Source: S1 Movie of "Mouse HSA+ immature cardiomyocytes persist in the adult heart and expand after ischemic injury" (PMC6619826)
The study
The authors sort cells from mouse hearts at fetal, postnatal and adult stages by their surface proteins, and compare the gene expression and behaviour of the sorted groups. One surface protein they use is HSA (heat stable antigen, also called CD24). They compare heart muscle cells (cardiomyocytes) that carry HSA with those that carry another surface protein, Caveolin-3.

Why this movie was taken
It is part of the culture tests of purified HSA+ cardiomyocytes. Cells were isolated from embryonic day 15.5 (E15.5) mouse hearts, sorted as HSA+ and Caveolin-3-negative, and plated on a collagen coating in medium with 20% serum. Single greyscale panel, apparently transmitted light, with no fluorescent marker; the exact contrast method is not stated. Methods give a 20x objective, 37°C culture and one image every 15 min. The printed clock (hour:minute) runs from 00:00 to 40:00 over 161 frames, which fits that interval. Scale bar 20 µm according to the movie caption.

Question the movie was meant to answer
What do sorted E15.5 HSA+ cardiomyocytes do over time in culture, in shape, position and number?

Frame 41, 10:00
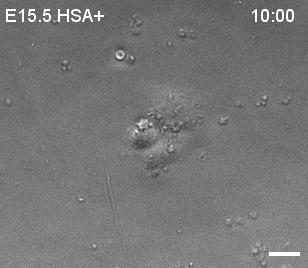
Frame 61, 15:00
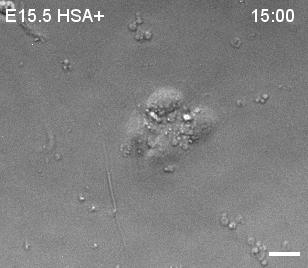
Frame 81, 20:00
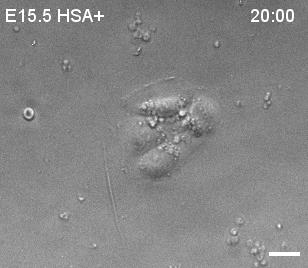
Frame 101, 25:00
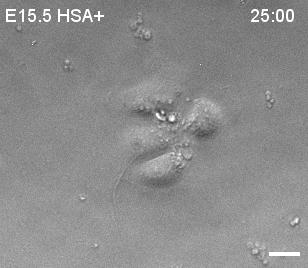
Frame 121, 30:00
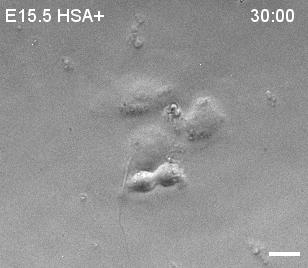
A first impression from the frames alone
Two clustered division rounds with a family-specific clock that loosens but is not lost. Frames: cleavages at about 09:45 and 11:00, then about 30:00, 31:00, 31:45 and 34:30, with no division in between. All four daughters re-enter division after roughly 20 to 23.5 h, and the lower sisters stay closest in time, about 1 h apart. Inference: sisters may inherit cycle timing, or shared serum exposure or contact may entrain them. All six divisions seen give separate lasting bodies, with no failed cleavage, in a lineage whose later members mostly become binucleate. This is one group, so the cause of the clustering is open.

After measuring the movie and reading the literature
Fetal heart cells divide twice in step
In one colony sorted from a fetal mouse heart, two touching cells became four and then eight in two bursts about 21 hours apart, as expected of any cells with similar cycle lengths that start nearly in step, and four cycle lengths are too few to show that timing is inherited or shared.

The key tests for a family-specific clock, comparison with unrelated cells and a serum step, cannot be run: this is one colony with no unrelated cell in view. The one available test, sisters against cousins, did not favour sisters but is weak.

The movie follows cells sorted from an E15.5 mouse heart as HSA+ and Caveolin-3-negative. The observation holds: six of six cleavages are present. Two touching cells cleave at 09:45 and 11:00; four of four daughters cleave at 30:00, 31:00, 31:45 and 34:30. Four bodies persist between the rounds and eight remain at the end. No splice or meaningful drift was found.

By position, the bottom and middle-left cells come from the first division, the top and right cells from the second. Intervals are 20.25, 21.25, 20.75 and 23.5 h, a coefficient of variation of 6.7%. The closest divisions in round 2 are between cousins, 0.75 h apart, not the lower sisters.

A special clock is not needed. If two cells divide together and cycles last about 21 h, the quiet gap is automatic. 'Loosening' compares two cells with four. At 10% scatter, independent draws give a median spread of 4.5 h, as seen. Summed sister differences are 3.75 h, against 2.75 and 3.75 h for the cousin pairings.

Several measurements limit this. Even a correlation of 0.5 would put sisters first in only 54% of runs, against 33% by chance. Two of five alternative lineage assignments, both less consistent with the images, would favour sisters. If true scatter were 20%, so tight a round would occur in 12% of runs. Correlation or entrainment is therefore untested rather than excluded.

Completed cleavage is unsurprising: HSA+ cells were all mononucleated in S4 Fig. That figure also places 28.7% of sorted HSA+ cells in the low-troponin gate, and the text describes cells as either dividing or contractile. Cardiomyocyte identity of this clone is thus inferred from the sort.

The paper shows this colony at two, four and eight cells in Fig 4F, without cycle times in the passages searched. The other three movies last under half an hour. The nearest known result is stepwise, gradually desynchronising growth of marrow stromal colonies with a 20 ± 4 h cycle (PMC13473582). What remains new is four cycle times from one fetal cardiac colony.

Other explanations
1. Inherited sister timing, strong enough to set the pattern (about 0.05; a weak correlation of the kind common in other cells is quite possible). For: established elsewhere; one of two sister pairs is within 1.0 h. Against: the other differs by 2.75 h, and the nearest clock-time pair are cousins. The test is underpowered.

2. Entrainment by serum, plating, contact or a roughly 24 h rhythm (about 0.1). For: 20% serum; NIH3T3 divisions lock to the circadian clock (abstract only); the spread is somewhat tight if true CV is 15-20%. Against: no positive evidence; mean interval 21.4 h. No unrelated cell and no time since plating, so untested.

3. Founders are sisters. Compatible with the best explanation. For: they touch in frame 1; unrelated cells of random phase would fall within 1.25 h only 12% of the time. Against: no birth is seen.

4. The clone is not a cardiomyocyte. Open. Post-sort gates read 94.2% and 92.5%, but S4 Fig B shows 28.7% of sorted HSA+ cells in the troponin-low/negative gate (66.3% positive; stage not stated on the panel). E15.5 cells 'either divided (approximately 20%) or were contractile (approximately 75%)'. No marker here, and 15 min spacing cannot show beating.

5. Imaging artefact (under 0.02). Rejected.

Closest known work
Nearest: PMC13473582 (opened), human marrow stromal colonies from single cells. Same: stepwise growth with plateaus at 2, 4, 8, 16; synchrony stronger in early generations and lost through scatter; division time 20 ± 4 h; some synchrony expected even from independent mitoses. Differs: cell type, 32 colonies, and it finds correlation beyond an independent model, which one family here cannot test.
What is left as new: four second-generation cycle times (20.25-23.5 h) from one colony of sorted E15.5 HSA+ cardiac cells. I found these in no paper I opened.

Others:
- PMC7018508 (opened): sister and cousin cycle correlations in neuroblastoma and mouse ES cells, with adequate numbers.
- PMC5493652 (opened): time-lapse of E16 mouse cardiomyocytes completing cytokinesis, alpha-actinin confirmed, about 5% dividing; no second-generation timing in the passages read.
- PMC4558647 (opened): neonatal cardiomyocyte cytokinesis against binucleation; clonal expansion.
- PMC5821855 (opened): single E9.5 cardiac cells form clones through several divisions in vitro.
- PMC9081338 (opened): FUCCI iPSC cardiomyocytes, S/G2/M about 18 h, citing 10.4 h for mouse E14.5.
- PMC4299496 (not opened; abstract): division locked to the circadian clock in NIH3T3.

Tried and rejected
- Repeated frames, splices or drift: rejected.
- Hidden divisions between rounds: image-change bumps at frames 63-67 and 99-113 checked; four bodies throughout.
- Image-change trace as an automatic detector: failed on its own (debris peak as high as a division; two of six absent from the z-score list).
- Failed or reversed cleavage: 0 of 6 to frame 161; unsurprising, as HSA+ cells were 100% mononucleated.
- Sister inheritance: not favoured with the tracked lineage; low power and dependence on tracking shown in a check.
- My own earlier statement that a tracking swap could not change the sister result: withdrawn. Two of five alternative assignments would.

